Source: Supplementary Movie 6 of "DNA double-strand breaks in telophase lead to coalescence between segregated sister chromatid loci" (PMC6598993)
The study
The authors arrest budding yeast (Saccharomyces cerevisiae) in telophase with the thermosensitive cdc15-2 allele (37 °C, 3 h), make random DNA double-strand breaks with the radiomimetic drug phleomycin (10 µg/mL), and examine the response of the checkpoint, the chromosomes and the spindle.

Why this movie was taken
It belongs to a set filming the bulk nuclear DNA in live mother-daughter cell pairs, with a mock-treated cell in another movie for comparison. This cell was filmed about 1 h after phleomycin addition. Red is the histone variant H2A-mCherry, which labels all nuclear DNA (strain probably FM2354). The grey-white outlines are probably bright field; the paper does not say so for this movie. Single view, wide-field microscope, one focal plane, stated as 2 min at 2 s per frame; the file holds more frames than that implies, so exact timing per frame is unsure. No printed clock; no scale stated.

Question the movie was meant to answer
After phleomycin in telophase, how is the histone-labelled DNA arranged in the mother-daughter pair, and does its arrangement or brightness change over the recording?

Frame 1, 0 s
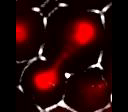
This budding yeast mother and daughter still form one cell pair, held in telophase with the anaphase already done: each body contains a compact mass of H2A-mCherry-labelled chromatin, and a faint strand joins the masses along the mother-daughter axis. Yeast divides its nucleus without dissolving the envelope, so the elongating spindle draws the sister chromatids apart inside one nucleus stretched through the bud neck. Normally the mitotic exit network, which includes the Cdc15 kinase, then releases Cdc14 phosphatase; mitotic Cdk activity falls, the spindle disassembles and the cell divides. Inactive cdc15-2 blocks that exit.

Phleomycin now probes an awkward situation: its breaks fall when sister chromatids, the preferred templates for homologous repair, lie in opposite bodies. The question is whether damaged chromatin stays apart or moves back toward its sister.

About 1 h into treatment, the two masses are similarly bright, and the lower one tapers into the strand, as expected if they share a nuclear passage. The strand could be stretched or lagging chromatin, or unincorporated H2A-mCherry in the nucleoplasm; bulk histone signal cannot distinguish these. Nor can one frame show whether phleomycin produced it, since an undivided telophase nucleus may already have a bridge.

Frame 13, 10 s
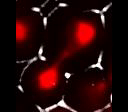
The lower chromatin mass changes shape within seconds while both masses stay in their own cell bodies. Its edge farthest from the neck barely moves at first, then draws inward over the second half of the interval. The side facing the neck holds its place and still tapers into the strand, so the mass becomes narrower. The upper mass shifts only slightly.

This is too fast for a completed repair step and probably reflects mechanics: microtubules could move or deform the flexible nucleus. Which ones is open, because companion tubulin movies from this study describe shortened, detached or absent interpolar microtubules after 1 h in phleomycin, so an intact spindle cannot be assumed. Tilting out of the single focal plane would also narrow the mass, so real compaction is not established. The centre-to-centre distance shortens by about 4%, but mainly because that one edge retracts, which is not yet sister chromatin coming back together.

The strand persists throughout and is not uniform: a brighter patch stays near its middle while the part next to the lower mass dims. The patch could be a small knot of histone-bearing chromatin lagging between the sister sets, or a stretch of the strand lying in better focus.

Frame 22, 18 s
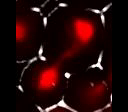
The upper chromatin mass now swings within its own cell body and changes from rounded to wedge-shaped, with its narrow end facing the strand. It barely moves at first, then shifts in steps around the middle and end of the interval. The neighbouring cell outlines stay put, so the nucleus is moving inside the cell. The lower mass keeps nearly the same position and shape.

The lobe moves outward, away from the neck, about as much as it moves sideways, so the distance between the masses regains most of what it lost in the previous interval. That small shortening was reversible, and the sister chromatin sets are not coming together.

A sideways and outward swing suggests a nucleus pivoting on a flexible connection. Astral microtubules, pulled by dynein at the cortex or pushing against it, probably supply the force, though neither is labelled here. The strand remains through the swing, faintest near the lower mass, and its central patch spreads and weakens slightly. The companion mock-treated cell's masses wander less, which would fit greater mobility after phleomycin, but one cell of each kind cannot establish it.

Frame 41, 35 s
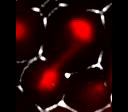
The upper chromatin mass reorients within its cell body, going from a wedge pointing at the strand to an oval lying across the mother-daughter axis. The shift is gradual: its outer shoulder spreads sideways first, the narrow end toward the neck then shortens, and by about 29 s its side facing the neck is broad. The nuclear lobe is probably turning or being reshaped by microtubule forces, although a tilt through the focal plane could contribute.

The strand also changes, from bent and patchy to straighter and more even, and it now runs visibly into the lower mass. Its dimness there was therefore temporary, not a break. Straightening could mean the connection came under tension, or that more of it moved into focus. The lower mass stays in place and narrows slightly late on.

The two masses remain about as far apart and as bright as before, so bulk sister chromatin is mobile and deformable but still segregated.

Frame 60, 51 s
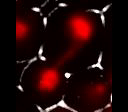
The two chromatin masses keep changing shape without approaching each other, which looks more like a stretched nucleus being jostled than sister sets coming back together. The lower mass loses its taper toward the neck from about 43 s and becomes rounder and broader, so its earlier narrowing was reversible and not lasting compaction. As it rounds up, the strand fades again where it meets this mass but stays visible across the middle, consistent with a flexible nuclear passage bending or drifting in depth.

The upper mass keeps its oblique, oval form through small fluctuations, then from about 46 s shifts slightly away from the neck. Its margin also softens, probably because the lobe moves partly out of the focal plane, so this does not show chromatin decondensing.

Fluctuating microtubule forces probably still drive these movements. Neither mass clearly gains signal at the other's expense, so there is no sign of bulk chromatin transfer through the neck.

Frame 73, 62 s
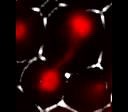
The upper nuclear lobe reorients slightly and the strand bends more sharply, while the sister chromatin sets stay apart. The strand is already gently bowed when the interval opens; by about 57-59 s it kinks and its upper part runs more steeply into the upper mass. That mass becomes a little rounder, mostly in the last few seconds, as its neck-facing end draws back. The lower mass hardly changes.

A brighter patch stands out just beyond the kink from about 54 s, with a dimmer stretch between it and the upper mass. Histone-bearing chromatin may have gathered there, although a bent strand could also bring one stretch into better focus.

The strand does not bend because the masses are approaching: their centres end about 2-3% farther apart. More likely, the upper lobe pivots and carries its attachment sideways while the other end is held near the neck. Judging from the incomplete outlines, the neck lies close to the lower mass, so the kink is in the strand's free part inside the upper body. Since the start, the line joining the masses has turned by about 9 degrees, so a slow net swing underlies the faster jostling. Astral microtubules could supply the force, but tilt in depth could also round the mass. Both masses have dimmed together by about a fifth, as bleaching or defocus would produce, again giving no sign of bulk transfer from one to the other.

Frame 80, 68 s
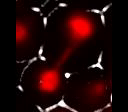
The upper nuclear lobe swings back, and its connection straightens with it, so the kinked arrangement lasted only seconds. The upper chromatin mass begins to spread sideways by about 64 s and by 66 s is again an oval lying obliquely across the mother-daughter axis. The strand loses its kink over the same few seconds and then runs nearly straight to the lower mass, which stays put.

A straight strand also accompanied a transverse oval at about 35 s. That recurrence supports a lobe rocking on a flexible tether, with the strand following its attachment point, probably under alternating microtubule forces, although tilt in depth could still contribute.

The upper mass ends slightly nearer the neck, cancelling part of its earlier small retreat. This is back-and-forth motion, not yet sister sets coming together. Both masses and the strand brighten together from about 65 s, each mass by roughly a tenth, while the strand also looks thinner and sharper. A shared gain with sharper detail fits the pair moving back toward the focal plane; chromatin passing between the masses would raise one at the other's expense.

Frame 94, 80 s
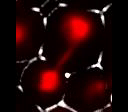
The connection between the lobes becomes a more prominent, nearly straight strand while the upper lobe makes a small sideways drift. From about 69 to 78 s the strand brightens by roughly a fifth relative to its surroundings. Its signal is patchy and rearranges: patches near the middle and closer to the upper mass give way to a longer bright stretch around the middle. The two masses hardly change in brightness meanwhile. Histone-bearing chromatin may be redistributing along the passage, since the strand's width stays steady, but a small tilt that brings more of it into focus remains possible.

The upper chromatin edge farthest from the strand's line withdraws from the nearby cell margin between about 70 and 76 s, then holds. The mass stays an oblique oval until about 79 s, then looks rounder, with a dim shoulder on the opposite side. That shoulder is probably chromatin tilting out of the focal plane, and one image is too little to call it decondensation or loss of histone.

Unlike the rounding at about 60 s, this one comes without a kink in the strand, so lobe shape and strand bending are not tightly coupled. Small turns may be absorbed where the lobe meets the strand.

The lower mass stays anchored. The centres end about 3% closer, within the earlier back-and-forth range, so the sister chromatin sets remain segregated.

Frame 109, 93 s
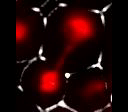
A bright stretch in the middle of the strand now shifts toward the upper chromatin mass, which suggests histone-bearing chromatin moving along the connection. It is brightest near the middle until about 86 s, lies about two thirds of the way along by 88-90 s, then merges with the dim cone at the upper mass, while the middle of the strand dims by about a third. The change could be a short length of lagging chromatin drawn into the upper lobe. However, the strand starts to curve at the same time, so a segment tilting through the focal plane could also shift the brightest point; direct proof would need depth and a marked locus.

The upper nuclear lobe turns back into an oblique orientation, so its rounding at 80 s was another brief excursion. Its chromatin regains signal on the side that had dimmed from about 85-86 s, and by 92 s forms an oval slanting across the mother-daughter axis. That recovery supports tilt through focus rather than decondensation or histone loss.

The cone on the oval's neck-facing side could be sparse chromatin or free H2A-mCherry where the lobe narrows into the nuclear passage. The strand stays straight through the early reorientation, then curves gently by 92-93 s, remaining continuous.

The lower mass stays anchored, and the centres end no closer than before. Any material moving in the strand is small beside the masses, so bulk sister chromatin remains segregated.

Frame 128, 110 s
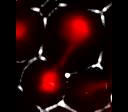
The middle of the connection loses much of its signal and then regains it, while the strand bends one way and then the other, so the tether is flexible but outlasts each deformation. Its middle keeps dimming from the start of the interval and is faintest at about 100-103 s, at roughly half its earlier brightness, while both ends stay brighter. A kink sits there at the same time. By 106-109 s the bow has flipped to the opposite side and a visible line again joins the masses, though the middle is still patchy. The dimming follows the bright stretch's shift toward the upper mass, as expected if histone-bearing material left the middle, but bending out of focus would look similar. Recovery within seconds argues against breakage and resynthesis.

The upper chromatin holds its oblique oval until about 98 s, then broadens. By 107-110 s its bright core is more nearly aligned with the mother-daughter axis, with a dim shoulder on one flank. A similar shoulder at 80 s proved temporary, so tilt through the focal plane again explains it better than decondensation. The dim cone at the strand's upper end also shortens, so that funnel was not a fixed structure. Microtubules probably move the lobe, although they are unlabelled.

The lower mass narrows slightly but stays anchored. The centres remain about as far apart, so this reshaping still brings no net approach of the sister chromatin sets.

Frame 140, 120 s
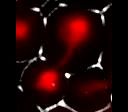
Both nuclear lobes deform in this interval, and the lower one, until now the steadier, takes part visibly. From about 115 s its chromatin spreads on the flank away from the neighbouring cell, turning a narrow block into a broader, lopsided mass, so its narrowing at 110 s was again reversible. The upper chromatin draws out toward the neck from about 117 s into a teardrop that funnels into the strand, while its bright core stays in the outer part of the lobe. A similar cone came and went around 93-110 s, so this is probably a recurring deformation or tilt of the lobe rather than the start of bulk chromatin transfer.

The strand dims at about 115 s and recovers by the end, and its bow deepens from about 115-117 s as the cone forms, suggesting a slack or pivoting tether, probably under microtubule forces. A neighbouring cell's nucleus also shifts back and forth, so such mobility is not unique to this pair, although that cell was presumably treated too.

The centres end about 4% closer than at 110 s, no closer than they were at 10 s, and most of that comes with the last image. This is within their back-and-forth range, and the masses do not exchange brightness, so the sister chromatin sets remain segregated.

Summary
In cdc15-2 telophase arrest, the yeast cell has segregated its chromatin but cannot exit mitosis, so the two sister sets probably share one stretched nucleus through the bud neck. Phleomycin should have broken DNA after those sisters, the preferred repair templates, were separated. Related work reports that sister loci can move back together after breaks at this stage (PMC12604858).

Throughout the movie, each cell body keeps one H2A-mCherry mass, joined by a dim, patchy strand. The lower mass narrows by 35 s, is rounder by 62 s and broadens again by 120 s. The upper mass is more mobile: it lies as a transverse oval at 35 s, rounds at 62 s, slants again by 93 s and draws into a teardrop by 120 s. It also swings sideways overall, turning the line between the masses by about 10 degrees, mostly in the first minute. The centres move a few per cent closer and farther apart, without progressive approach. The strand is the most changeable part: it kinks near 62 s, brightens by 80 s, shifts a bright stretch toward the upper mass at about 86-90 s, loses its middle signal near 103 s and recovers. Microtubule forces on a flexible nucleus probably drive the motion, with some tilt in depth; no microtubules are labelled. The file holds 59 distinct images, each repeated, so times are good to about 2 s.

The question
About 1 h after phleomycin, the histone-labelled DNA lies in two separate masses, one per cell body, linked by a dim strand (0, 35, 62, 93 and 120 s). Its fine arrangement changes within seconds; the masses neither merge nor exchange places. Both masses dim together by about a fifth up to 62 s, brighten together by roughly a tenth at 65-68 s as the strand sharpens, and then stay fairly level. That fits bleaching plus a focus shift, with no gain in one mass matched by loss in the other. The strand's brightness varies about twofold, independently of the masses. Histone-bearing material may therefore move along the strand, in amounts small beside the masses; saturated cores and one focal plane could hide small transfers.

The companion mock-treated cell supports a phleomycin effect: its connection is several times fainter and nearly vanishes at the neck, and its masses wander less. That is one cell of each kind, so it suggests a cause without proving it. Bulk histone also cannot reveal whether individual sister loci meet.

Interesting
The two lobes move unequally: the upper reorients repeatedly while the lower is steadier. Their spindle poles may experience different astral forces, or the lower lobe may be steadied by lying close to the apparent neck. Confidence is moderate for the difference, low for the cause. Identify mother and daughter, image tubulin and a pole marker in 3D, then compare dynein mutants and mock-treated cells.

The strand carries bright patches, and one shifts toward the upper mass at 86-90 s before the middle dims. This could be lagging chromatin travelling along the passage, or a bending strand passing through focus. Confidence is moderate that signal redistributes, low that DNA moves. Film z-stacks with a DNA dye, a marked chromosome-arm locus and a nuclear-envelope marker; photobleach or photoactivate histone in the strand.

The upper mass develops a dim region beside its bright core, at 93 and especially 120 s. It could be chromatin-poor nucleoplasm, nucleolar chromatin or out-of-focus signal. Confidence is low. Fast z-stacks with nucleolar and envelope markers would distinguish these.

